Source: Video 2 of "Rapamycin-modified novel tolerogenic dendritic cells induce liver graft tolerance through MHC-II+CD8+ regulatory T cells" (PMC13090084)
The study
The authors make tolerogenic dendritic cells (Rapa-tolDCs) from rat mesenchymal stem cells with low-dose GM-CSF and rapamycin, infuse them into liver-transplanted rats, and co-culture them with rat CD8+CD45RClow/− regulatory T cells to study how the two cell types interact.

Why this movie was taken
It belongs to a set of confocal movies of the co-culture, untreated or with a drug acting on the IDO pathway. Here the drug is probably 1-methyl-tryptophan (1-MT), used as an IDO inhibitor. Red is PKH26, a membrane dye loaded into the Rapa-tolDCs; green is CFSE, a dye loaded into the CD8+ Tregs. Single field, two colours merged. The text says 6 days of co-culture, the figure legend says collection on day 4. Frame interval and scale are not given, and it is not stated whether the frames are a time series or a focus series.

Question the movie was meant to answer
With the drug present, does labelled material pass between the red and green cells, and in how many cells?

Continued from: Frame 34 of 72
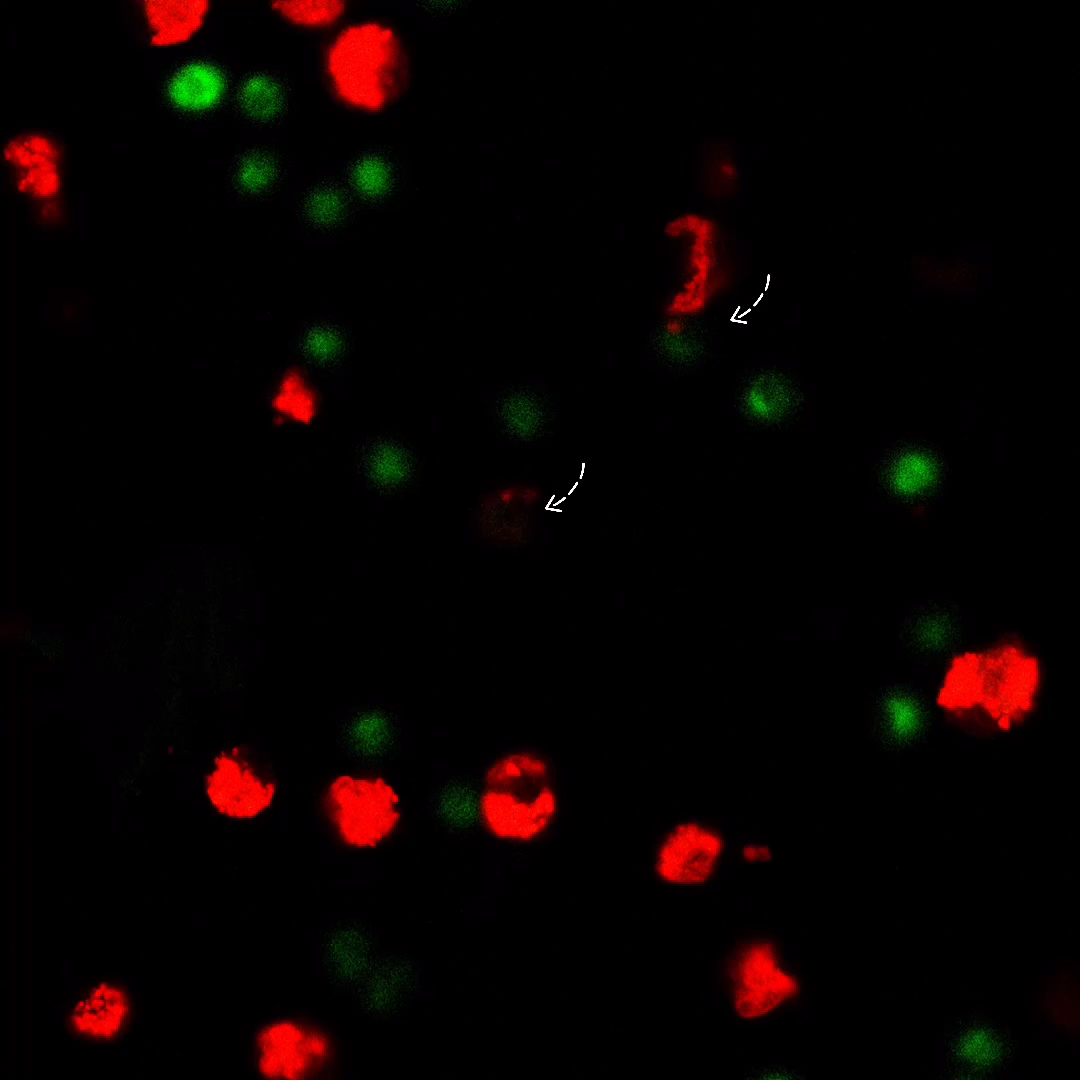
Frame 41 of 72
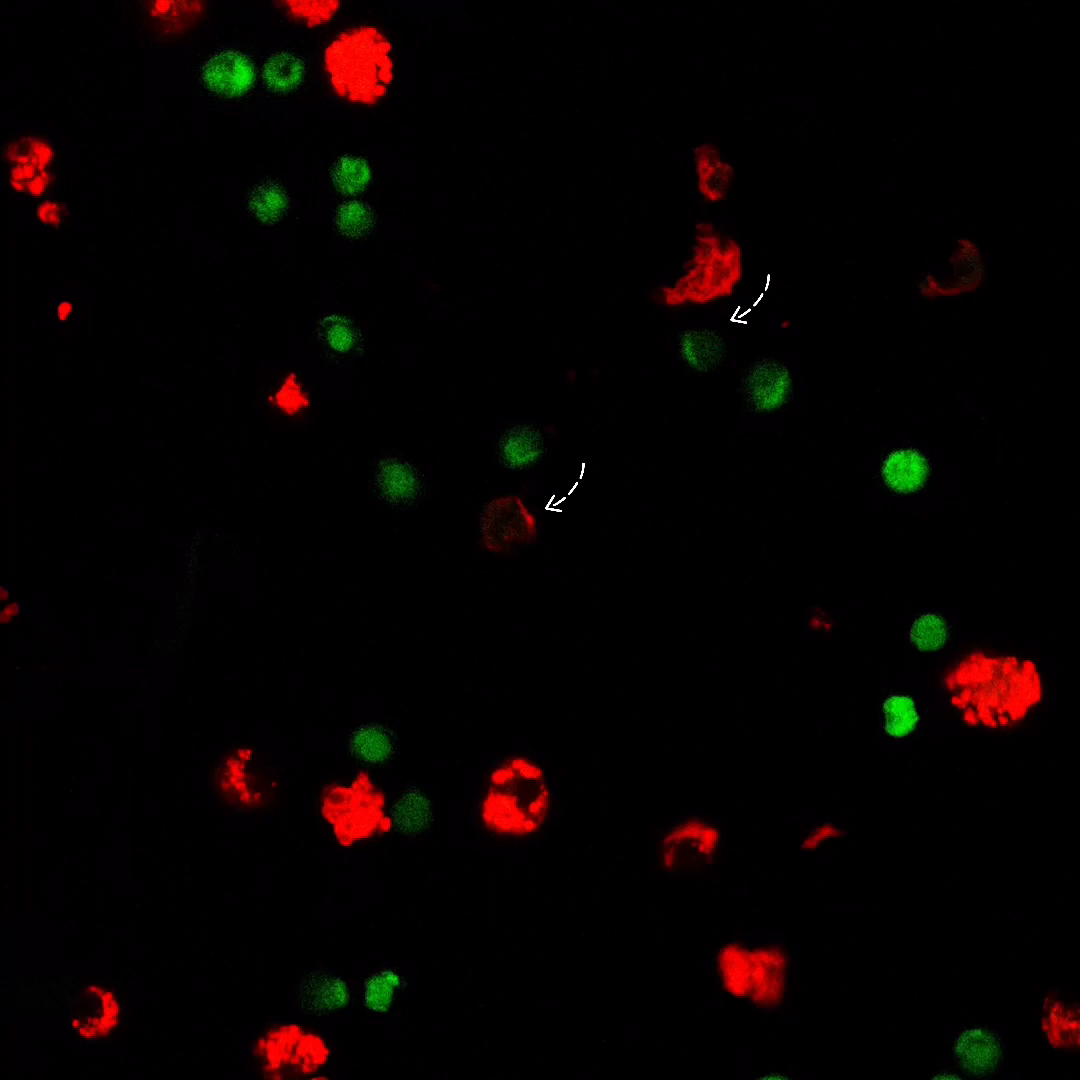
The cells have probably not replayed an encounter; the imaging has moved to another focal plane, close to those of the first two views. The dendritic cells show almost the same outlines as then, and most Tregs lie within about a tenth of a cell width of where they were in those views. The previous view differed by about a third of a cell width. Treg position therefore seems to follow depth rather than the order of display, so the views are probably shown out of the order in which they were taken. The Treg beside the ring-shaped dendritic cell is back against its lobed neighbour for the same reason, and the Tregs shift in different directions while the dendritic cells hold position, as expected if the dendritic cells are better anchored.

The marked Treg below the curved dendritic cell shows CFSE but no visible PKH26, and the body at its edge is gone from this plane. That weakens the case for uptake there, though it may lie above or below. The other marked cell has a PKH26 rim with a bright streak along one side, suggesting labelled membrane around a dim interior. Any CFSE inside is too faint to show that it is a recipient, so transfer under the drug remains unproven.

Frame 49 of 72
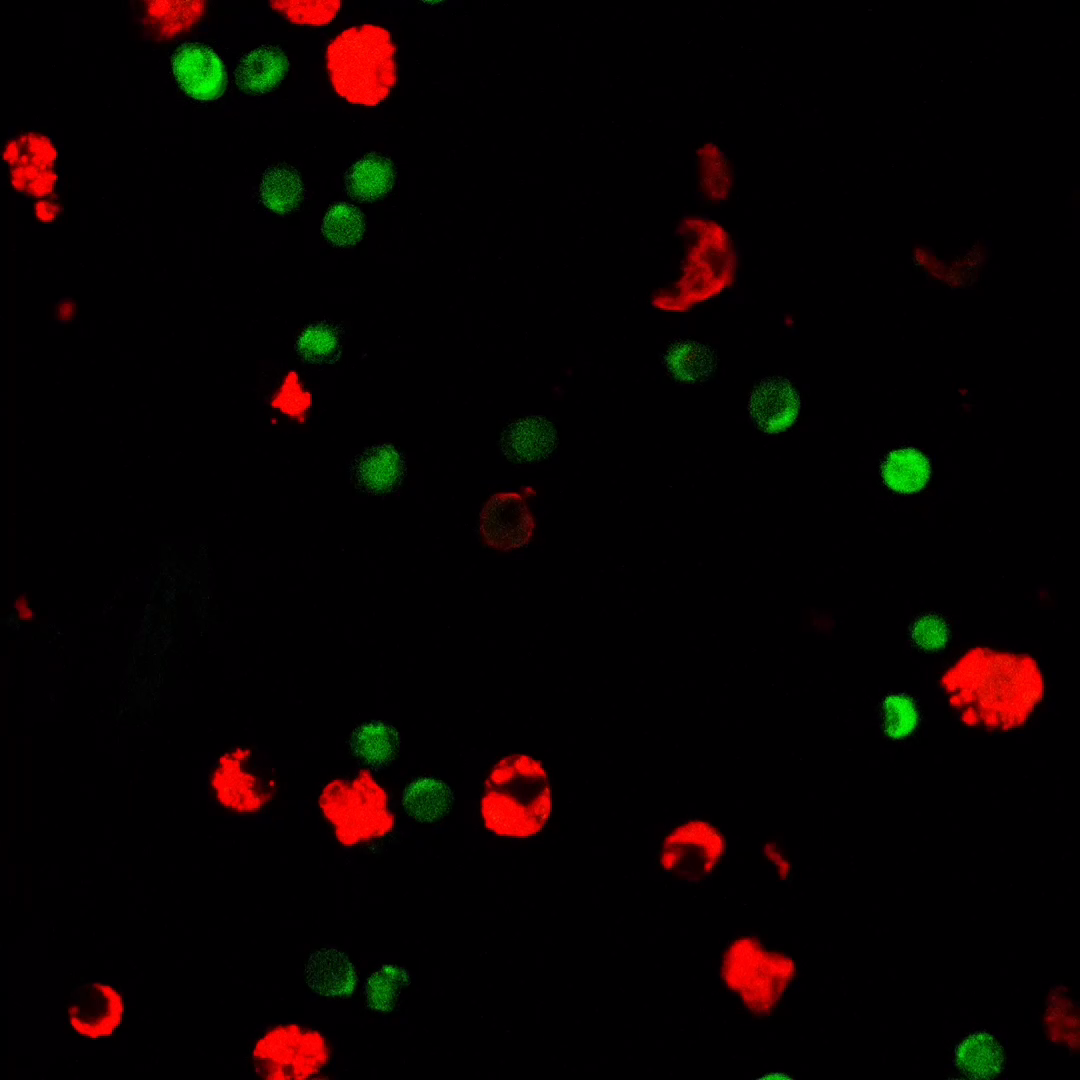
The marked thin-rimmed cell now gives the clearest view of a possible exchange partner. PKH26 traces almost its whole edge, with a small PKH26 body on the side where the bright streak lay, so the two may be one structure cut at different depths. The body could be a vesicle docking, a bleb leaving or a torn membrane piece; a still view gives no direction. A faint CFSE-like haze surrounds a darker centre, probably the nucleus. It is several times stronger than the signal in other structures with as little PKH26, so simple bleed-through is unlikely, yet it reaches only about a tenth of a typical Treg's level. It could be CFSE material gained by a poorly labelled dendritic cell, autofluorescence, or what remains in a Treg after about three divisions, since each division halves CFSE [PMC6446909]; a PKH26 rim would then be acquired membrane. This view cannot choose between them.

The marked Treg below the curved dendritic cell stands farther from it and shows no convincing PKH26, apart from a faint speck near its centre that is barely above noise. Tregs shift in different directions, including one now apart from its lobed neighbour, while dendritic cells stay anchored. As everything arrives in one step, this is probably another plane, not a timed separation.

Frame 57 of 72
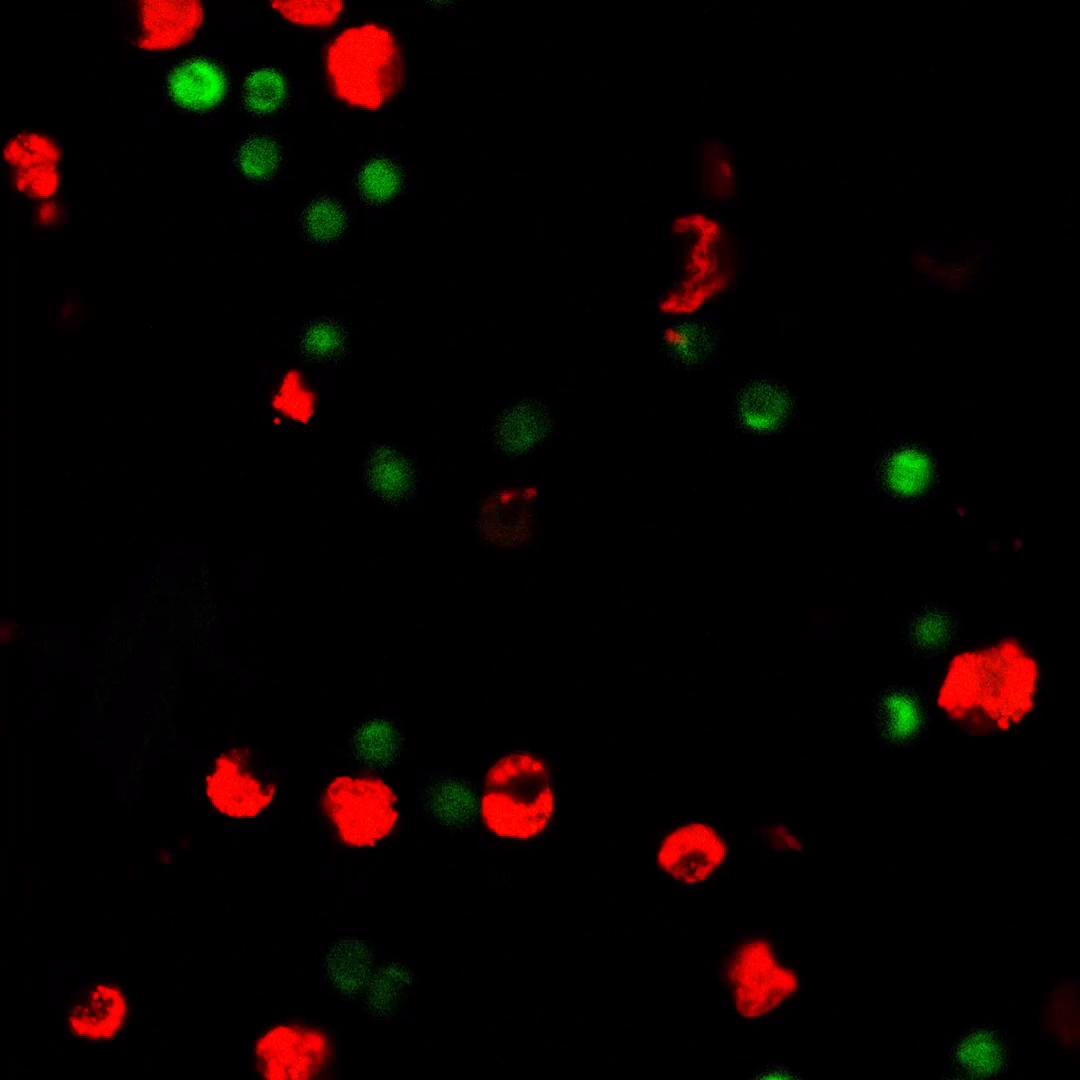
The marked Treg below the curved dendritic cell again carries a PKH26 body, now overlapping the upper edge of its CFSE-filled cytoplasm. Its return beside the same Treg strengthens the case for attachment and softens my frame 41 view that its absence weakened uptake. The body could be a vesicle or a nibbled piece of dendritic membrane. Since this Treg's CFSE is faint and diffuse, the section probably grazes its top or bottom, so the body may lie on its surface rather than inside.

In the other marked cell, the PKH26 rim gives way to a few spots along one edge over a dim body, as membrane-bound vesicles or a ruffled edge would look when cut off-centre. It shows no clear CFSE.

One dendritic cell's dark centre has partly filled with PKH26, consistent with a cut beside the nucleus through endosomes, and many Tregs dim together. This fits another plane rather than dye loss. The Treg now touching the ring-shaped dendritic cell shows no exchange.

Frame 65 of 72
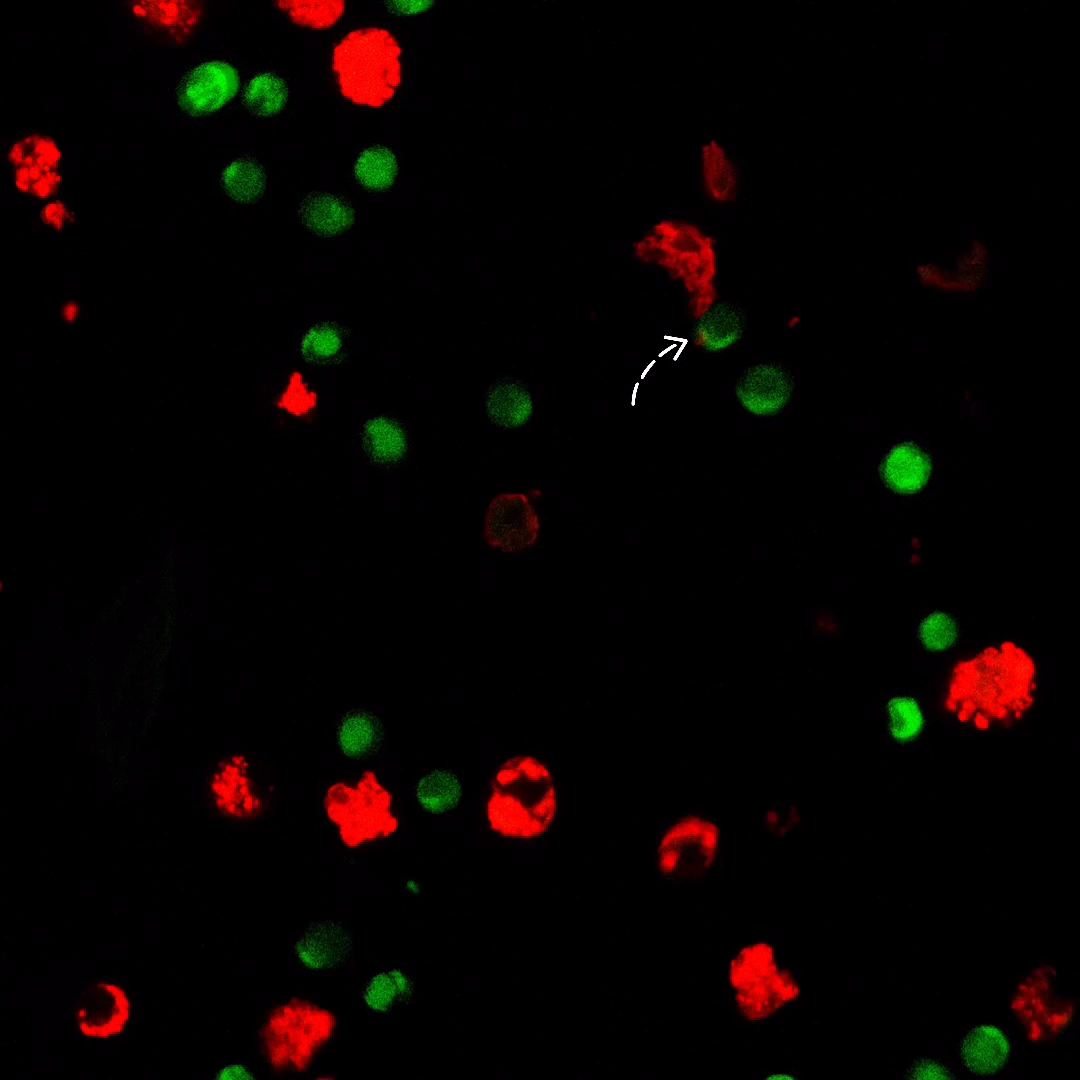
The curved dendritic cell has changed shape and its PKH26-filled extension now lies against the marked Treg, the closest apposition yet at this site. A new depth alone is a poor explanation: much of the cell now lies outside the whole outline it had in the combined view, whereas nearly all other dendritic cells still fall inside theirs. The Tregs have also moved to positions that the combined view does not contain. This image was therefore probably taken at a separate moment, with the curved cell moving or extending a process in between. Whether that moment came before or after the other views is unknown.

A tapering part of the dendritic cell meets the Treg's upper edge, and a small PKH26 body sits lower on the same side, partly overlapping the CFSE rim; the authors' arrow points here. A body was also present on this Treg in the last view, at a higher point on its edge. If it is the same one, it has travelled with the Treg, which favours attachment. It could be membrane nibbled from the dendritic cell, a docked vesicle, or the tip of the extension curling around the Treg. It remains peripheral, so internalisation is not shown, and a gap below optical resolution could remain between the two cells.

The thin-rimmed cell again has a PKH26 outline with a body just outside it and the same weak haze. The Treg beside the ring-shaped dendritic cell is now clearly separate from it.

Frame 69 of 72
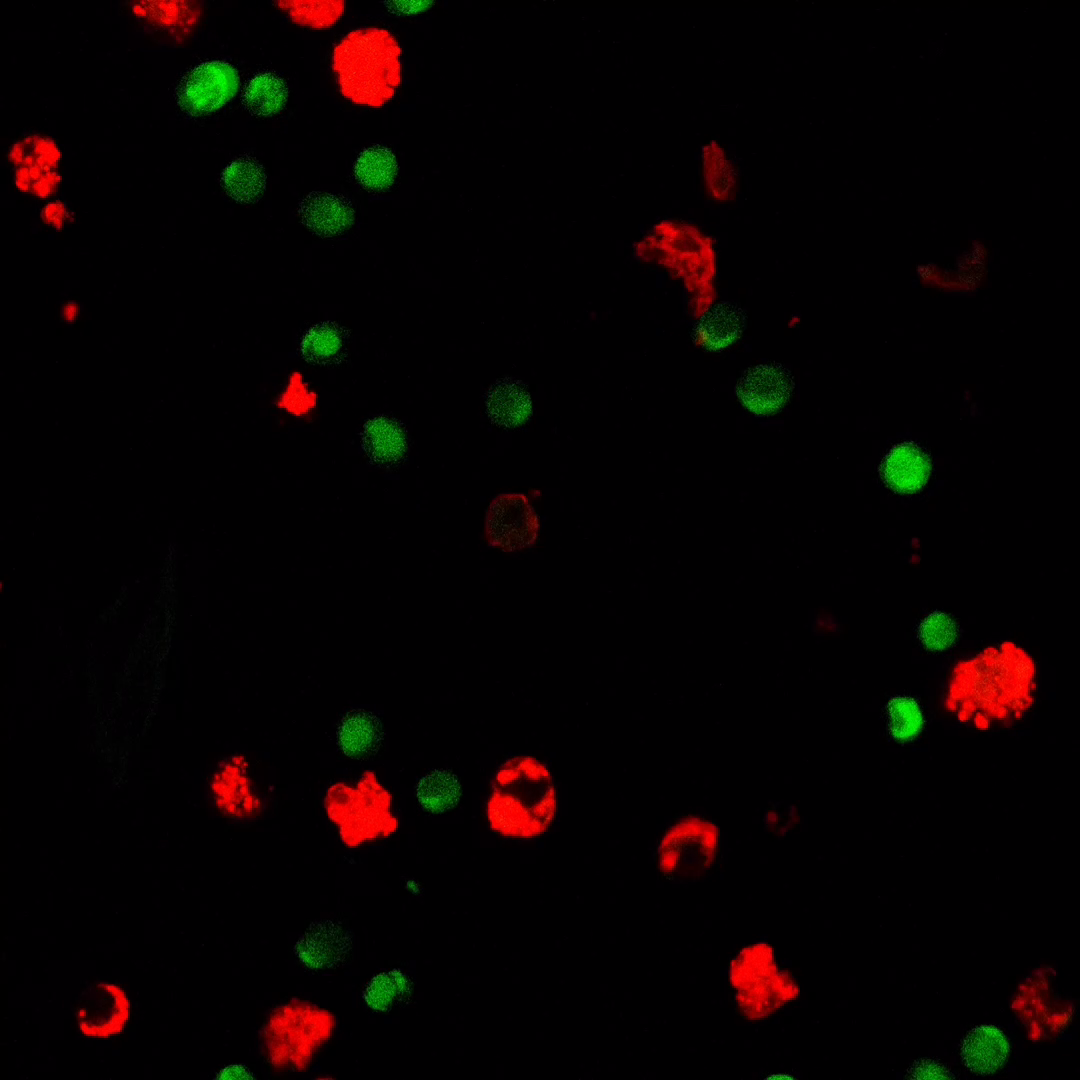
Neither population changes over this interval. The tapering extension of the curved dendritic cell still meets the marked Treg, and the small PKH26 body stays at the Treg's edge without moving inward or detaching. The image is probably held again, so this does not show a lasting contact or a transfer stalled by the drug.

The Treg's CFSE is stronger on the side away from the extension, but its unattached neighbour has a similar crescent. The asymmetry is therefore more likely cytoplasm beside a dimmer nucleus than polarisation toward or away from the dendritic cell. The extension contains no visible CFSE, so nothing supports passage in the other direction, although PKH26 could mask a small amount.

In this view, one Treg among roughly twenty carries a convincing peripheral PKH26 body. That fits rare membrane capture or vesicle docking, with uptake unproven.

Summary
Tolerogenic dendritic cells and CD8+ Tregs share this culture, where contact or vesicles could carry material between them. In other work, dendritic-cell IDO makes kynurenines that favour regulation; the drug, 1-MT by elimination among the paper's three movies, should block this, but neither dye reports it. No time scale is given.

The dendritic cells keep PKH26 in coarse clumps, probably endosomes and lysosomes, around dark nuclei. Tregs hold diffuse CFSE. The movie is nine still images, each held for eight frames. Seven are single planes of one focus sweep shown out of order; from dendritic-cell structure alone the depth order is 1, 41, 9, 49, 17, 57, 33, or the reverse. In that order the Tregs shift about a tenth of a cell width or more per step, so they were alive and crawling during the sweep while the dendritic cells stayed anchored. The Treg between two dendritic cells travels about its own width. Frame 25 merges these planes, so its bridges and doubled Tregs are superposition. The image from frame 65 does not fit the sweep and comes from another moment, earlier or later.

A PKH26 body lies beside or on the Treg below the curved dendritic cell at frames 17, 33–40, 57–64 and 65–72, but not at 1, 9, 41 or 49; it need not be the same body. At 65–72 an extension of that dendritic cell lies against the Treg.

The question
The movie answers partly. PKH26-bearing material is probably attached to one Treg of about twenty (57–72, with a body at its edge at 33–40), but it stays peripheral, so internalisation is not shown. The second arrowed cell has a thin PKH26 rim and a CFSE-like haze in every plane. The haze exceeds what other weakly labelled structures show but is only about a tenth of a typical Treg's level; its identity and double label are uncertain. No convincing CFSE enters a brightly labelled dendritic cell, though PKH26 could mask a little. So there are two candidates among roughly forty cells, one stronger than the other.

The paper's 3,4-DAA movie shows at least two strongly double-labelled cells and two to seven overlap sites per view; single-plane views here show none or one. The direction agrees with the authors' caption that 1-MT inhibited exchange, but cell density differs and each is one field. The untreated movie shows a single close-up pair, one cell bearing several PKH26 bodies, so it gives no rate. A reduction by the drug is therefore compatible with these movies but not established.

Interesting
1. The curved dendritic cell reaches outside its whole earlier outline at frame 65, so it probably moved or extended a process; fixed shape cut at new depths does not explain it. It could be probing the Treg, or the Treg may have crawled into its path. Confidence: moderate to high for movement, low for purpose. Test: timed z-stacks with an actin reporter and synapse staining.

2. The thin-rimmed cell keeps PKH26 at its edge, unlike the clumped dendritic cells (49, 69). It could be a divided Treg that acquired membrane, a poorly labelled dendritic cell that gained CFSE material, or a dying cell. Confidence: high for the pattern, low for its cause. Test: lineage markers (CD8, CD11c), a viability dye and single-dye controls.

3. Tiny CFSE fragments lie near or below the lobed dendritic cell (1, 9, 69), and PKH26 bodies lie free of cells. Both populations may shed vesicles or apoptotic pieces, but PKH26 also forms particles with protein that cells take up and that look like vesicles [PMC12087298]. Confidence: moderate that they are real, low for origin. Test: annexin V, isolated vesicles added to unlabelled cells, transwell culture and dye-only controls.

